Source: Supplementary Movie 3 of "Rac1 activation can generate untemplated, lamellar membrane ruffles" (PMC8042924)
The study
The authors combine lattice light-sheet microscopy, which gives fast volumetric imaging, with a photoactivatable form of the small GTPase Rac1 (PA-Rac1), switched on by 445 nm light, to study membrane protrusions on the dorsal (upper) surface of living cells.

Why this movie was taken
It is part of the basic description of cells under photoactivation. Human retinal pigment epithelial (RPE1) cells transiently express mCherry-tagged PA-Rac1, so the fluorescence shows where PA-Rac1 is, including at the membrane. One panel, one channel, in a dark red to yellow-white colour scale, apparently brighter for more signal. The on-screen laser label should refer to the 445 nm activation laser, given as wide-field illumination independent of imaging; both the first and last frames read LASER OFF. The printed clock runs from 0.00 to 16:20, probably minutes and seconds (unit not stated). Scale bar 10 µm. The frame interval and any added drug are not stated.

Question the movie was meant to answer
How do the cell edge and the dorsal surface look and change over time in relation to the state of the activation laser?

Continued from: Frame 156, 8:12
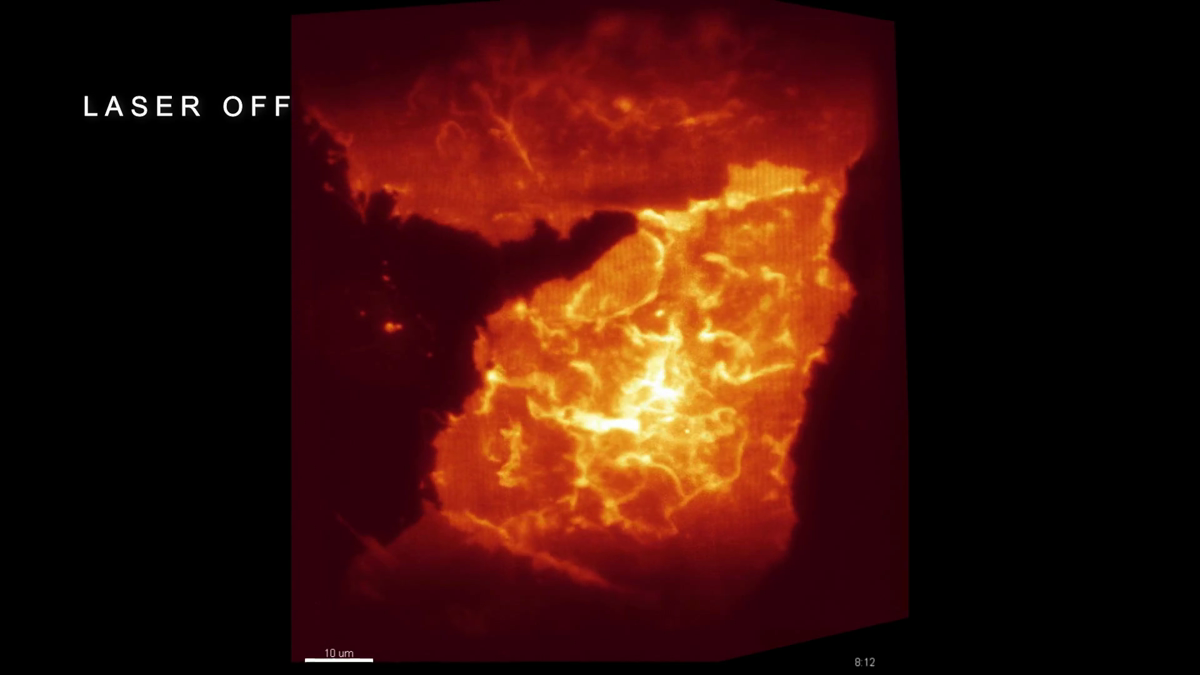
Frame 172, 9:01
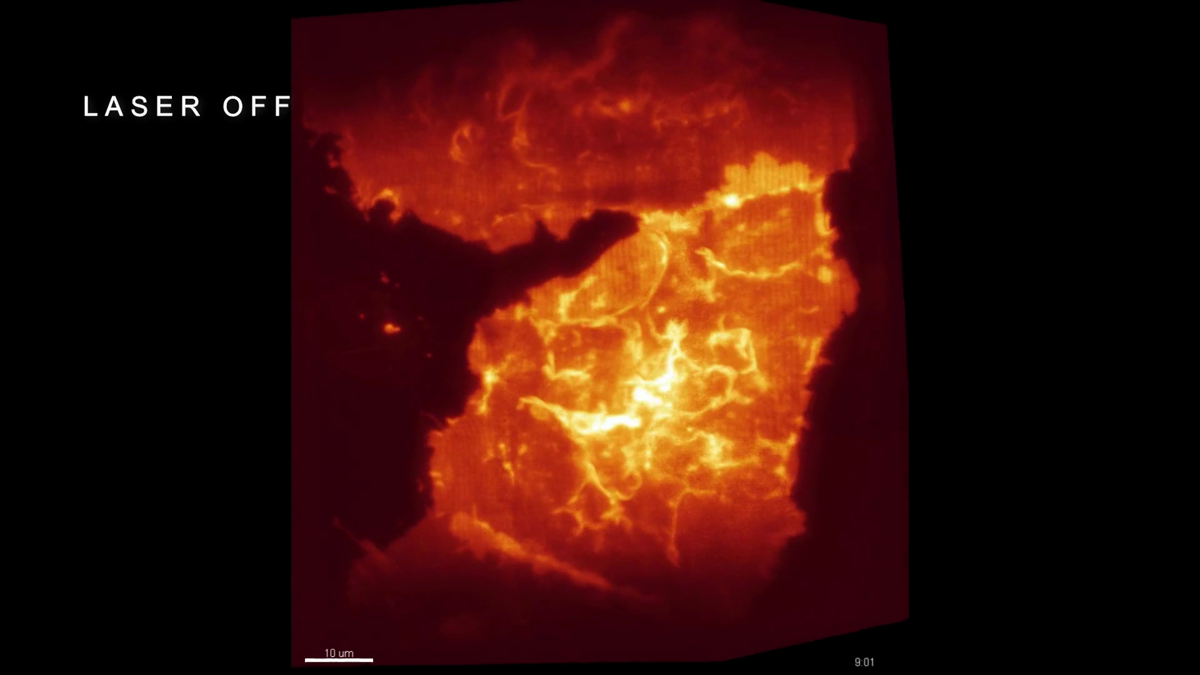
About 95 seconds after the laser label went off, the RPE1 cell is still spreading locally and its dorsal membrane still builds long ridges. PA-Rac1 that had been in darkness this long should have largely returned to its caged state, judging from other work, so continued growth needs explaining. The activation-linked brightness step has still not reversed, so light may have continued beyond the label; residual active Rac1, slow downstream signalling or endogenous Rac1 are alternatives the mCherry signal cannot separate.

Below the junction, short folds join between about 8:30 and 8:50 into one curved ridge bordering a smooth patch, clear evidence that ruffles can link sideways. Elsewhere folds are lost: the closed loops on the far side of the central bar break into branched scraps, and a zigzag fold near the opposite margin shrinks to spots. The dense membrane beside the bar thins into separate ridges, while the bar persists.

The free-flank bulge gains about another micrometre and broadens toward the junction, whereas the opposite margin has nearly stopped advancing. The sheet over the neighbour holds its ground with a more scalloped edge. The neighbour's straight branched ridge bends into looser curves. The surface remains close to its most ridge-like, open state, so recovery has not clearly begun.

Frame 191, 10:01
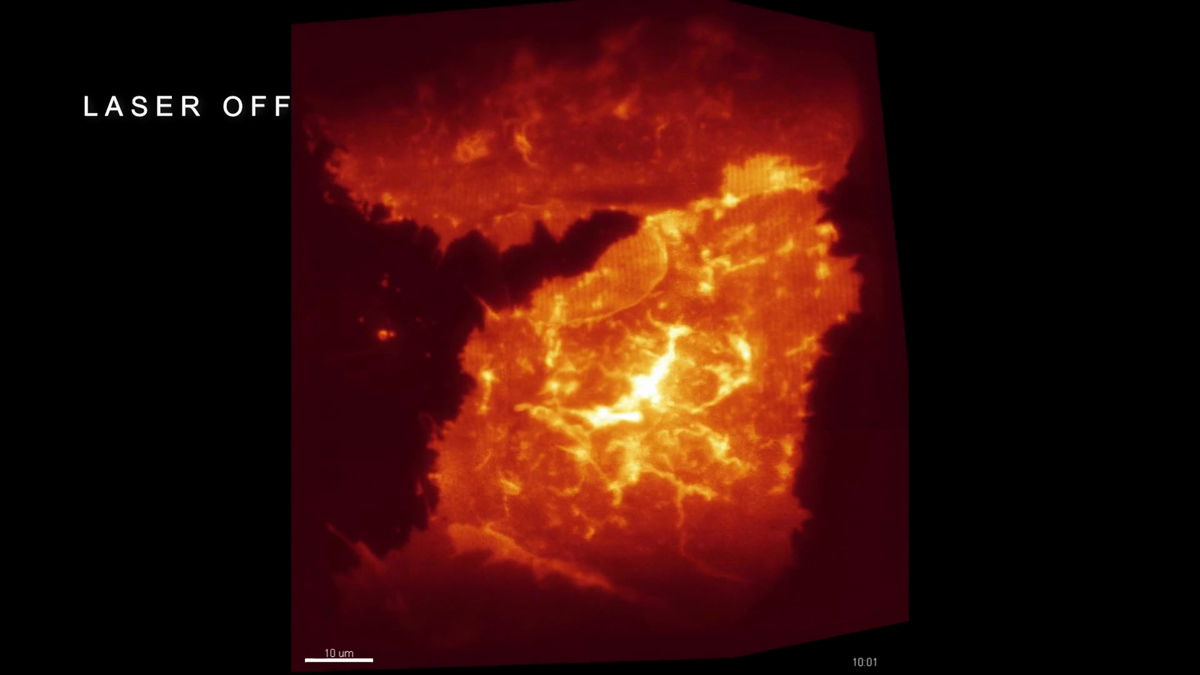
About two and a half minutes after the laser label went off, the RPE1 cell is turning back toward its dark pattern: its long dorsal ridges break into short wisps. The curved ridge below the junction shrinks from about 9:10 to a thin line and scattered spots, and the branched network below the central bar fragments after about 9:40. The brightness step that arrived with activation reverses between 9:01 and 9:11, just as this begins, so the cells may have been in real darkness for under a minute rather than since 7:25. Branched actin is probably no longer being replenished as fast as it disassembles, consistent with PA-Rac1 re-caging after either off time. The return is incomplete: a thin ridge near the lower margin lengthens, and the central bar's two bright parts join into one thick band, perhaps as nearby folds gather there.

The margins also lose their smoothness. Fine spikes reappear beside the smooth lamella, where the corner lobe draws back by about a micrometre, the edge opposite the free flank becomes serrated, and the neighbour's edge becomes deeply scalloped. Local withdrawal leaving retraction fibres is likely, although new filopodia would look similar. The free-flank bulge is at its fullest and the sheet over the neighbour largely remains, so spread area outlasts the long ruffles.

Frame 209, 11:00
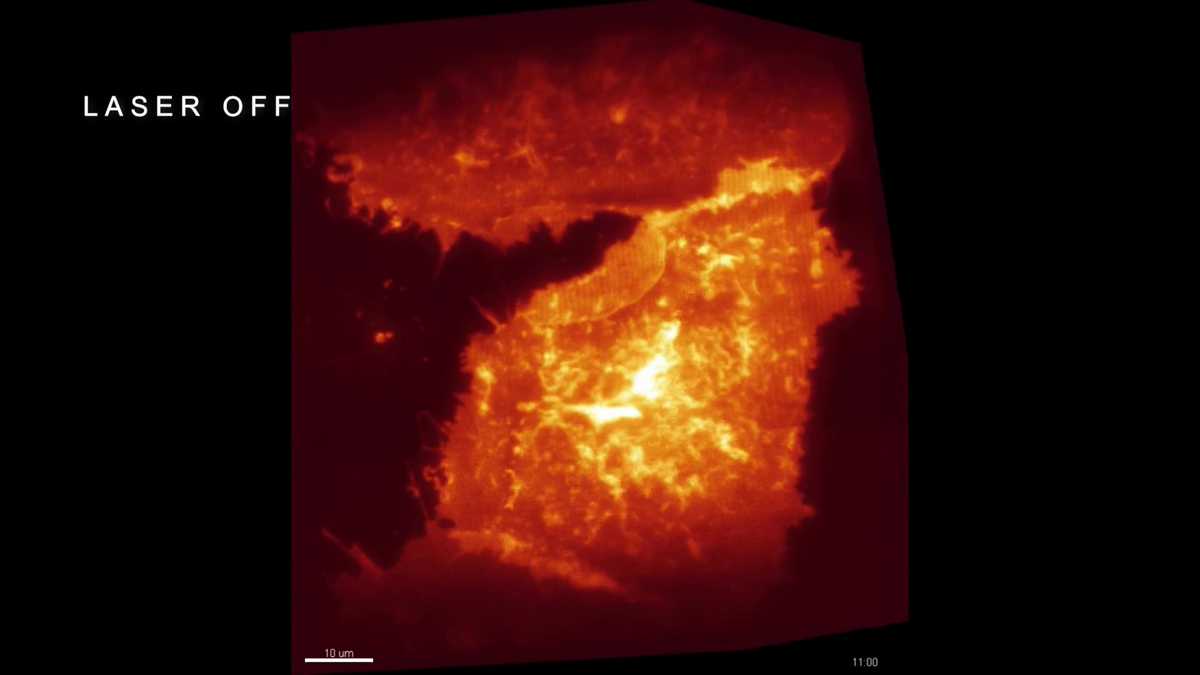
By 11:00, about three and a half minutes after the laser label went off and nearly two after the brightness fell back, the RPE1 cell has returned its dorsal surface to something close to the dark pattern. From about 10:20 to 10:40, the looped ridge beside the central bar thins and breaks up, the thin ridge near the lower margin disappears, and short wisps fill the formerly smooth patches. Folding is therefore redistributed into many short protrusions, probably filopodia and small ruffles, rather than shut down, as expected if broad Rac1-driven sheets are no longer supported once PA-Rac1 re-cages. The central bar's two parts separate again, so their joining was temporary.

The margins follow. Spikes and curled hooks multiply opposite the free flank, the corner lobe beside the smooth lamella gives back another 1–2 µm, and the neighbour's ragged edge curls into small rings, as before activation. The free-flank bulge becomes more notched but stays out, and the sheet over the neighbour persists, slightly thinned. Texture thus recovers before much of the spread area, perhaps because adhesions hold the extended membrane, though adhesions are not visible here.

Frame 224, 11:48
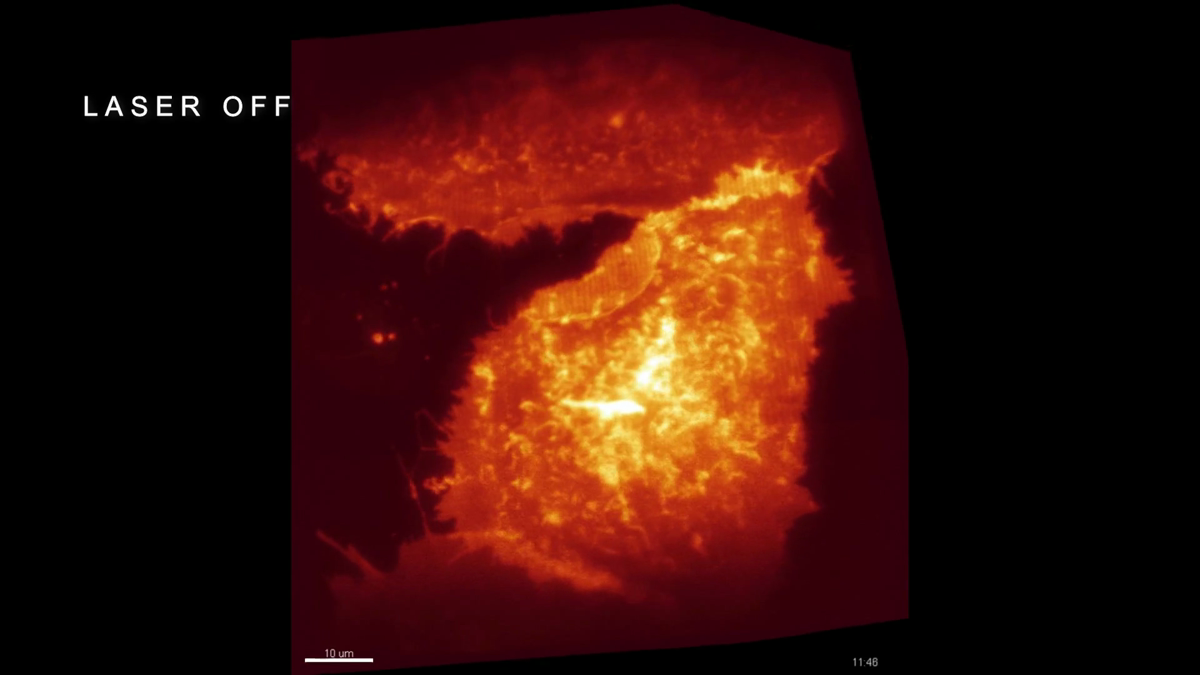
The RPE1 cell has settled into dark-style turnover: short dorsal protrusions form and collapse, while the free flank starts to give back its light-associated bulge. Below the junction, a bright cluster of folds breaks into separate spots and fine curved wisps, and similar wisps now cover much of the body. The upper, oblique part of the central bar also loosens into patches while the lower part stays compact, so only the lower part looks truly long-lived; the upper may be mostly gathered folds.

The free-flank bulge keeps a pointed, notched tip, but its sides draw back by roughly 1–2 µm, as if membrane withdraws between anchored points. Where the neighbour meets this flank, a fine forked process appears in the gap from about 11:23 and persists, probably a retraction fibre or filopodium. Opposite, some hooks give way to a long, thin fibre. The overlapping sheet holds with only slight trimming at its free-flank end, so slow, local withdrawal fits better than collapse.

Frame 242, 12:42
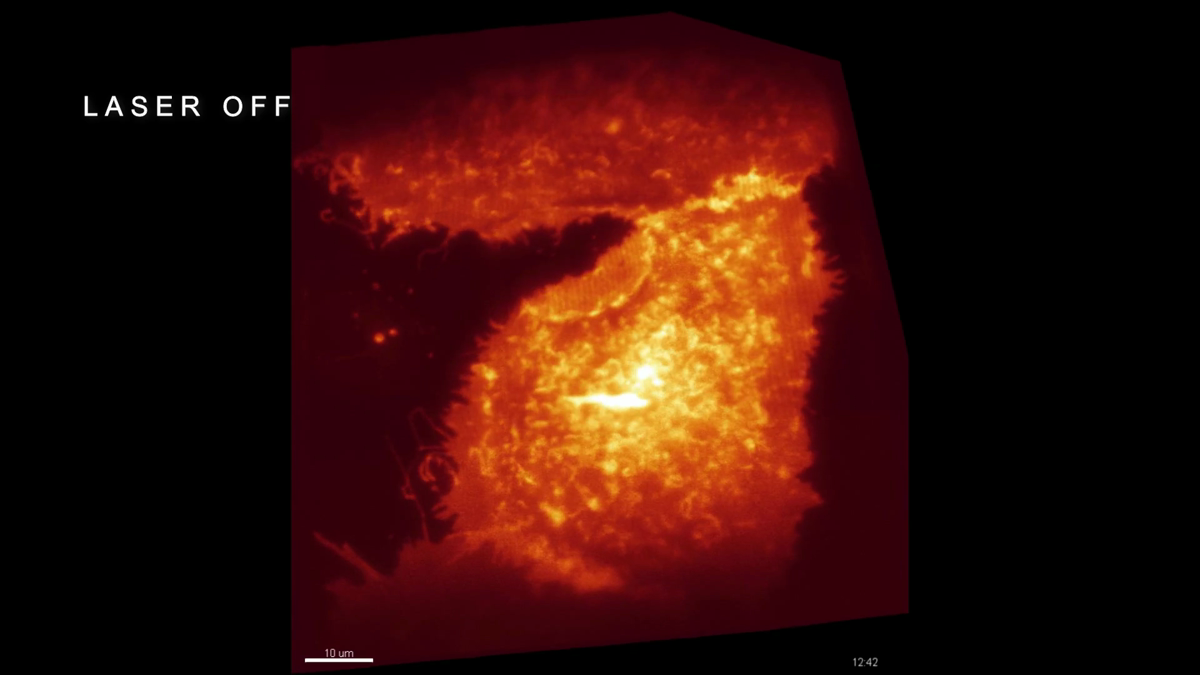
About five minutes after the laser label went off, the RPE1 cell is giving back most of its gain on the free flank while short dorsal protrusions keep turning over. The sheet overlapping the neighbour narrows slightly and its front becomes more jagged. The free-flank bulge draws back by roughly another 2 µm and breaks into distinct spikes, as if membrane withdraws between anchored points. A curved fold persists just inside this flank, perhaps where slackening membrane buckles or a small ruffle rises. This supports gradual local withdrawal, probably because actin assembly no longer offsets retrograde flow and contraction.

The upper, oblique part of the central bar shrinks over the minute to a compact spot, while the lower bar holds; the upper part was therefore largely gathered folds. Short wisps now cover the surrounding body more evenly.

The forked process beside the neighbour loses its free branch by about 12:18, so it lasted roughly a minute. Opposite, a hook curls into a larger loop, and the neighbour's ragged corner grows more hooked, continuing the dark-style edge pattern.

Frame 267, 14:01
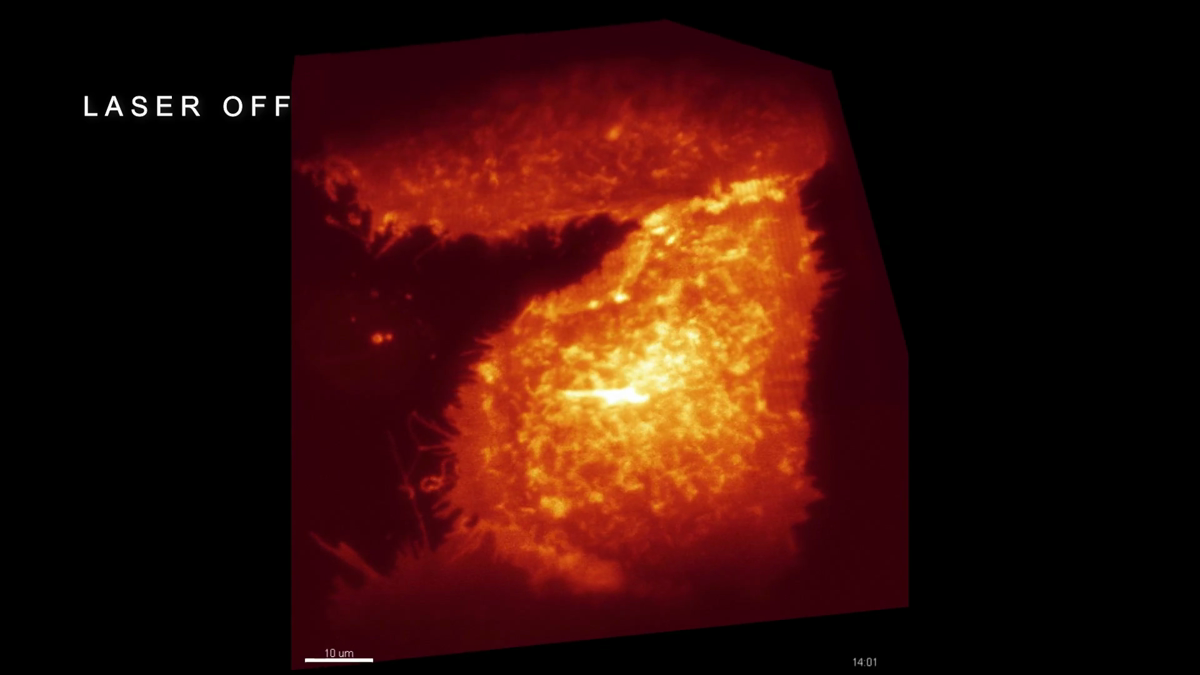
The RPE1 cell now narrows its smooth lamella, whose free edge had so far stayed nearly still. From about 12:55 the inner bounding arc shifts toward the free edge beside the junction, while the free edge itself draws back by only about 1 µm, mainly at the end away from the junction. The rounded arc becomes angular, with a compact bright spot at the kink from about 13:09; folds beside the junction brighten into spots by 13:52. Slack membrane is probably being gathered into folds as retrograde flow and contraction outpace actin assembly. The local reshaping is too uneven to come from the slow view tilt alone. The bounding arc is therefore long-lived but not fixed.

The sheet over the neighbour flattens into a narrower band, and the free flank keeps fine spikes while the curved fold inside it fades. Remodelling is spreading to more margins, still without collapse.

The upper spot of the central bar disperses by 13:52 while the lower bar persists. Opposite the free flank, the large loop tightens to a small ring and a branched process appears nearby.

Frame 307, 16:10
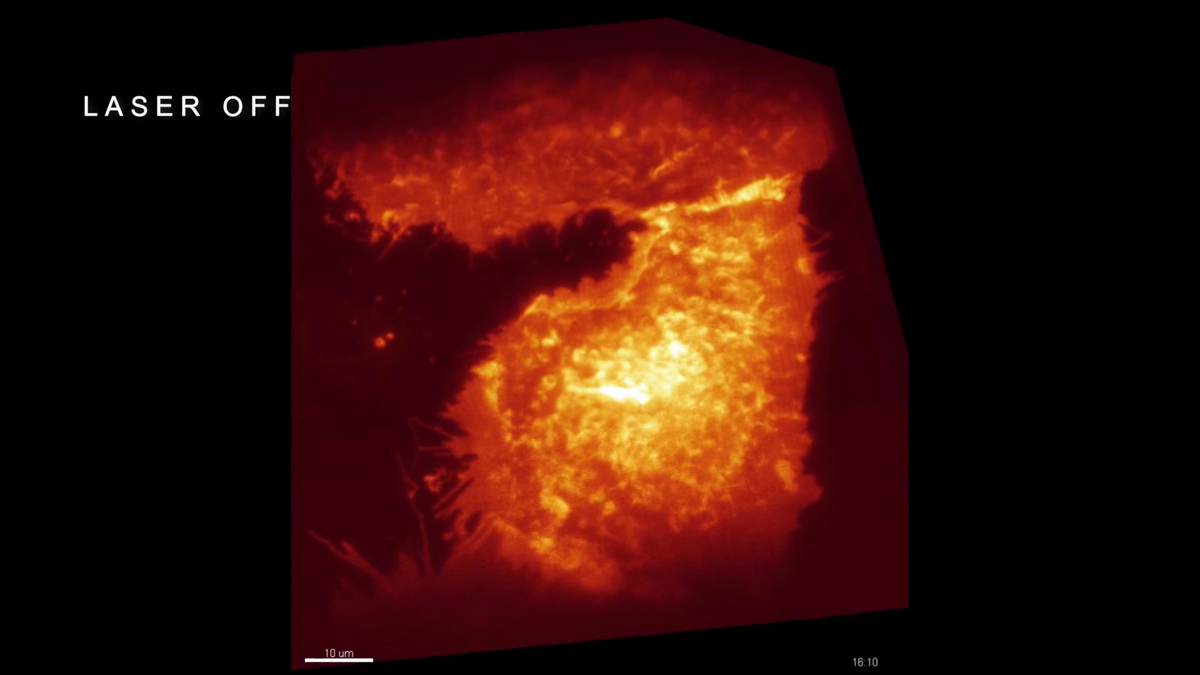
Nearly nine minutes after the laser label went off, the RPE1 cell is withdrawing its smooth lamella in earnest. After about 14:20 its free edge draws back by roughly 3 µm in the stretch toward the junction, and by under 1 µm farther along, and becomes scalloped, widening the gap to the neighbour. The bounding arc loses its bright kink spot by about 15:07 and is a continuous line again, so that spot was a temporary fold. Retrograde flow and contraction probably exceed actin assembly here, although withdrawal this late need not be a delayed effect of PA-Rac1 re-caging.

The sheet over the neighbour tightens into a thin, bright band. Opposite the free flank, membrane draws back between longer, parallel spikes, strengthening the retraction-fibre reading. The neighbour instead pushes out one blunt lobe and withdraws beside it, so edge behaviour is local rather than synchronized.

On the dorsal surface, folds thin out in a belt inside the margin and concentrate around the persistent central bar, perhaps carried by inward flow. Oblique streaks appear on the neighbour. The long, linked ridges seen around activation have not returned on the main cell.

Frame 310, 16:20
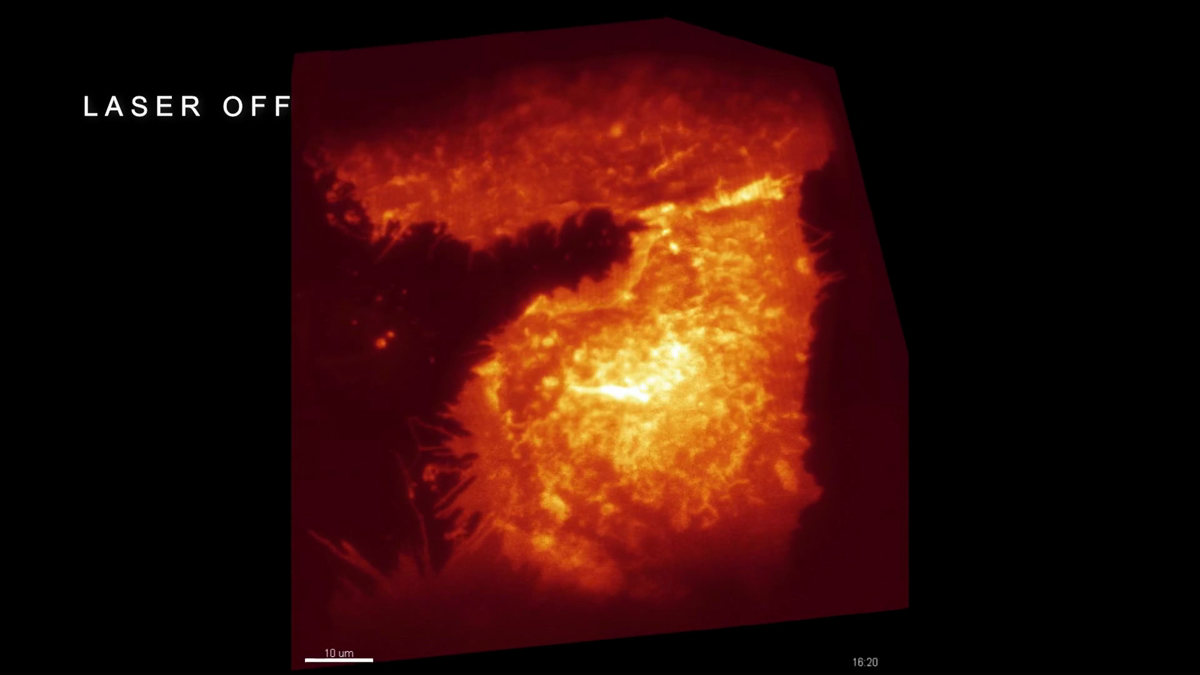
In these last ten seconds the RPE1 cell only refines its dorsal folds, and its spread area does not change measurably. Around the corner where the lamella meets the junction, broad patches give way at 16:20 to finer wisps and a few compact bright spots, and a small ring beside the central bar fills in to a spot. These are probably short protrusions collapsing, but one final time point cannot exclude a slight change in sharpness. The scalloped lamella edge, its bounding arc, the bright junction band and the central bar all hold, so the slow withdrawal is not resolvable over this interval.

Across the movie, short dorsal protrusions turn over without the laser. Light coincides with longer, linked ridges and smoother, advancing margins. These persist past the label's switch-off at 7:25; the ridges break up only after a brightness step reverses at about 9:10, perhaps the true end of exposure, and gained area is lost more slowly. One light cycle without a control supports, but cannot prove, PA-Rac1 as the cause.

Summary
RPE1 cells shape their dorsal membrane and margins by building and dismantling actin-supported protrusions. In PA-Rac1, as known from other work, blue light frees Rac1 to drive WAVE–Arp2/3 actin branching, and darkness re-cages it (reversible lamellipodia in PC-3 cells: PMC4029798). mCherry shows where PA-Rac1 and folded membrane lie, not Rac1 activity.

In the dark (0:00 to 5:43), short dorsal protrusions, probably filopodia with some small ruffles, turned over within about a minute, and a free-flank lobe drew back. The laser label came on at 5:43. By 6:13, longer, linked ridges replaced many wisps and margins began to fill in; by 7:02, the corner beside the smooth lamella had advanced about 3 µm and other stretches about 1 µm. The label went off at 7:25, yet long ridges and local spreading continued to about 9:01. The ridges broke up from about 9:10, and short wisps had largely returned by 11:00. The free-flank gain was mostly lost by 12:42; the smooth lamella narrowed from about 12:55 and drew back about 3 µm toward the junction after 14:20. Actin assembly probably dominated first, then retrograde flow and contraction.

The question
The movie answers this partly. It describes the appearance clearly: in the dark, short dorsal protrusions and spiky edges that hold or slowly withdraw (0:00, 3:51); with light, long, linked ridges and smoother, advancing edges (6:13, 7:02), persisting after the label's switch-off (8:12, 9:01). Short protrusions and spikes then return (11:00, 11:48), while withdrawal continues to 16:10.

The off response is less certain. Both cells brightened in one small step at light-on, with no matching drop at the label's 7:25 switch-off; the drop came at 9:01–9:11, just as the ridges began to fail. Exposure may have lasted until then, making recovery prompt rather than delayed.

The timing at light-on and the neighbour's similar response support photoactivation. However, one light cycle without a light-insensitive control cannot separate PA-Rac1 from other effects of light; in PC-3 cells a dominant-negative PA-Rac1 did not respond to 445 nm light (PMC4029798). The PA-Rac1 signal shows neither actin nor Rac1 activity, so mechanism remains inferred.

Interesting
First, light reorganized many short dorsal protrusions into fewer, longer ridges around smooth patches (7:02, 8:12); the total length of visible ridges fell by roughly a quarter by 8:48, then recovered. Another recording from this study shows finger-like dorsal spikes in the dark and ruffles under light, so this may be a switch from filopodia to sheets; spreading may also consume small folds. The pattern is clear; its cause is uncertain. Imaging actin and membrane tension reporters during repeated pulses, with a light-insensitive mutant, would help.

Second, recovery did not stop at the starting state: at 16:20, in nearly the 0:00 viewing angle, the smooth lamella is narrower, the free-flank lobe is gone and the spikes opposite are longer. The lobe was already shrinking before the light, so part is slow drift; the rest could be contractile rebound, perhaps through RhoA, or photodamage. Confidence is high for the change, low for the cause. RhoA and myosin reporters, ROCK inhibition and unlit cells would test it.

Third, the lower central bar persisted throughout while nearby folds turned over. It may be a deep fold or perinuclear membrane pool. Persistence is fairly certain, identity is not. Nuclear, Golgi and membrane markers, with photobleaching to measure exchange, could identify it.

